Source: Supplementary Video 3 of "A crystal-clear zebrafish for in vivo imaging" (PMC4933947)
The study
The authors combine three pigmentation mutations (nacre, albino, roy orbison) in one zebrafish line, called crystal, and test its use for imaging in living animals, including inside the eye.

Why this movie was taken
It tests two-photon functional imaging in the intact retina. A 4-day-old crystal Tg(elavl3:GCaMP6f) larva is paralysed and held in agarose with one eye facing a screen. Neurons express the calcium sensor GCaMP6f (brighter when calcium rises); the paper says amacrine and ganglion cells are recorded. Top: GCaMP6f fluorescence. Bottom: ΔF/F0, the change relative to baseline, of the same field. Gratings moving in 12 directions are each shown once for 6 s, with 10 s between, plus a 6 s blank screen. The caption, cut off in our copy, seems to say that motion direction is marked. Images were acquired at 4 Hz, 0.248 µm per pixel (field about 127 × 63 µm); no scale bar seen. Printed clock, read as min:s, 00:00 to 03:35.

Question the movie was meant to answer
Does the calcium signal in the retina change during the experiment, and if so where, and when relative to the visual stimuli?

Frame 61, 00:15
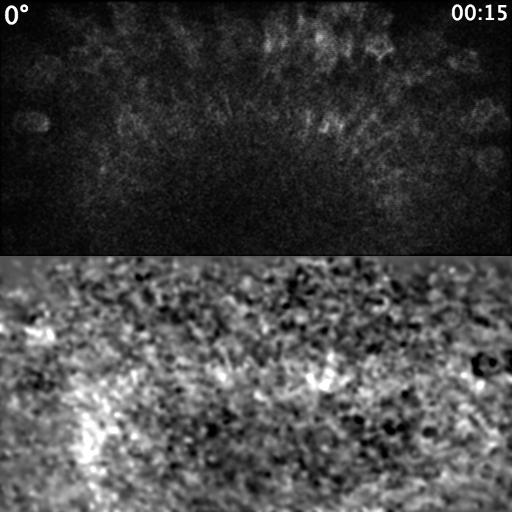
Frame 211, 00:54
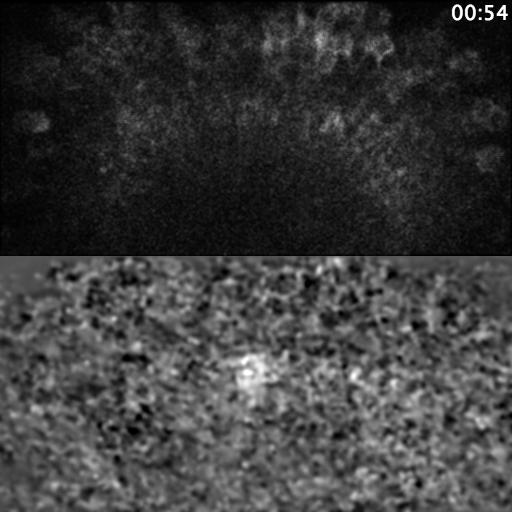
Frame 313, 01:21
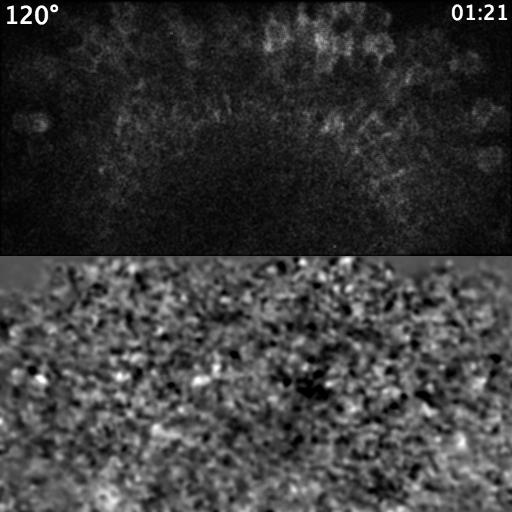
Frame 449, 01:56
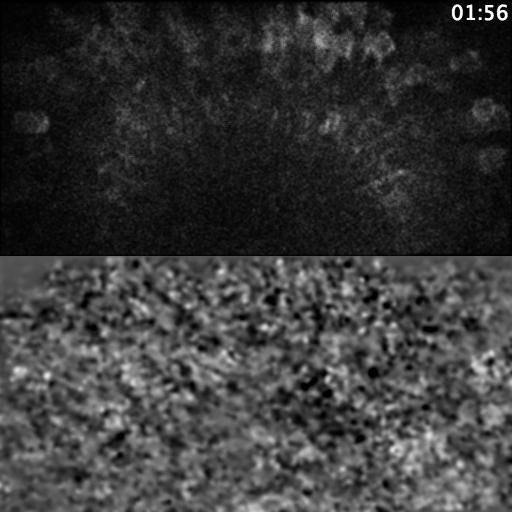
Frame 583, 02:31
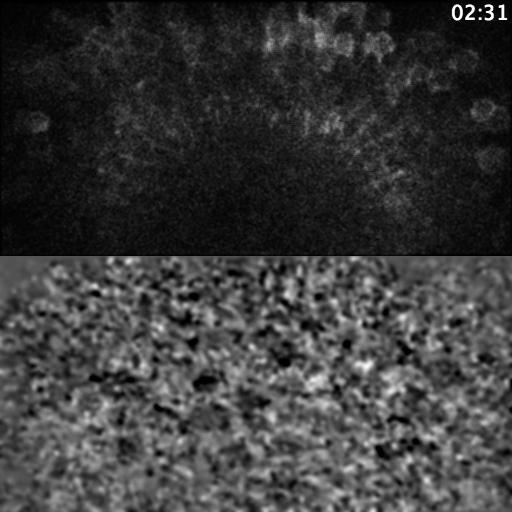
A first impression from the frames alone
Six-second clock: the blank-end rise and the late grating peaks fall at the same delay from trial start. Seen (notes): arch and opposite-flank neuropil rise 6 to 9% at 01:39 to 01:41, about 6 s after the null mark appears at 01:33. In several grating trials neuropil peaks again about 6 s after the mark (02:26, 02:42, 02:58, 03:13). The background gives stimuli of 6 s, yet printed marks last about 7 to 8 s, so the mark may outlast the stimulus. Inference: both events may be responses to the screen returning to its inter-trial state, through OFF bipolar cells or a luminance step. The null trial is then a control for motion but not for a screen change. The first flank does not join in the blank, so onset-driven and offset-driven neuropil may be partly separate.

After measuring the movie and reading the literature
Retina answers when gratings, and one blank, end
In one fish retina, parts of the nerve-fibre layer brighten about six seconds into most grating trials, when the grating should stop, and the same parts brighten near the end of the only blank trial, which may mean that something on the screen changed as the blank ended.

The screen was not recorded and the blank was shown once, so what follows is a measured coincidence with an inferred cause.

Most of the responding neuropil rises when a grating starts and stays up. Other parts, mainly the right flank and the inner edge of the arch and left shoulder, jump about six seconds in. With the region chosen without the trial being tested, the jump is at least 5% in 7 of 12 gratings and at least 3.5% in 9 of 12; at 30° and 90° it is almost absent. Angles ran nearly in sequence, so direction and time cannot be separated.

In the one blank trial the right flank rises 5.1% and the arch 3.7% at about this delay; the left flank does not move. The blank map matches the grating-offset map at r = 0.52-0.57, against a maximum of 0.38 in 114 quiet windows, and the match survives masking the two brightest spots. Against this, the rise is 0.3 s late (1.7 SD), only 2.7% in the window matched to gratings, and one arch spot began rising mid-blank. Quiet windows that do not overlap number only 14, so chance cannot be pushed below about 1 in 15 without more blanks. Dark corners and top cell bodies are flat.

The reader's timing suspicion is supported: onset to late jump is 5.8-5.9 s, as Methods state, while printed marks average 7.3 s.

The likeliest cause, inferred, is that every epoch ended with a screen change (about 60%). The main difficulty is that the blank's start evokes nothing comparable, so a simple brightness difference does not fit well; a brief transient at epoch end, or neuropil sensitive to one polarity, might. Chance is the main rival (30%). OFF bipolar cells are not shown. In the arch and left shoulder the offset response lies on the conventional ON side (11/12, 11/12 and 12/12 gratings), but not on the right flank (0 of 11 and 8 of 12), where the blank rise is clearest. Zebrafish layers overlap anyway (PMC4848346). Contrast-suppressed terminals described there could feed the grating peaks, not the blank.

Fig. 4d plots traces including the blank, but the paper uses the blank as noise and I found no discussion of offsets. The tectal movie's blank is silent, with other stimuli, projector and tissue. Responses to a stimulus stopping are ordinary. What remains is a caution: this blank may not be a clean null, and the printed mark is longer than the stimulus. A photodiode and repeated blanks of varied length would settle it.

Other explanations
1. Chance spontaneous activity at blank end, about 30%. For: n = 1; local spontaneous events exist (frames 211, 221); one arch spot began mid-blank; no blank-start response; one inter-trial window reaches r = 0.38. Against: whole-map match survives masking the spots and exceeds all inter-trial windows.
2. Internal timing or retinal state with no screen change, about 4%. No positive evidence; cannot be excluded without a photodiode.
3. Light leak, movement, focus, baseline or display scaling, about 3%. Against: dark corners and top INL flat, raw panel used.
4. Other, about 3%.
For the grating late peaks alone (separate question, not part of the above sum): rebound of contrast-suppressed ON terminals (PMC4848346) may contribute, about 35%, but a blank has no contrast to release. A 1 Hz last-cycle or sampling effect is about 5%: two consecutive samples are high at a fixed lag with a distinct map.

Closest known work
Nearest opened: PMC4848346 (passages), zebrafish bipolar terminals. Same: larval zebrafish inner retina in vivo; ON terminals suppressed by contrast, densest in deep layers, which could gain when a grating stops. Differs: full-field flicker, bipolar-specific sensor; no stopping grating or blank end in passages read.
PMC7416113 (passages): On/Off maps of zebrafish ganglion cell dendrites by depth and eye position. Same: polarity maps in the IPL. Differs: full-field and noise light; no grating offset in passages read.
PMC4963213 (passages): same laboratory, gratings in amacrine cells and bipolar terminals; static gratings also evoke RGC responses. No offset or blank-end response in passages read.
PMC6591004 (abstract only): adaptive orientation coding; not opened.
Left as new: only that one blank trial in this dataset ends with the grating-offset map. Offset responses as such are ordinary.

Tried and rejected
A general 'inner band' claim, made in my first draft from the arch only: sector by sector it fails on the right flank, so it is narrowed to arch and left shoulder. In-sample 9 of 12 at least 5%: leave-one-out gives 7 of 12. Whole-field means: mix regions. Two spots alone explaining the blank: masking leaves r = 0.46. Light leak and movement: flat controls. Blank-start response: no map match beyond 0.16; a local rise of about 6-9% at lower right after blank start is seen but unreplicated. Tectal movie: no blank response.

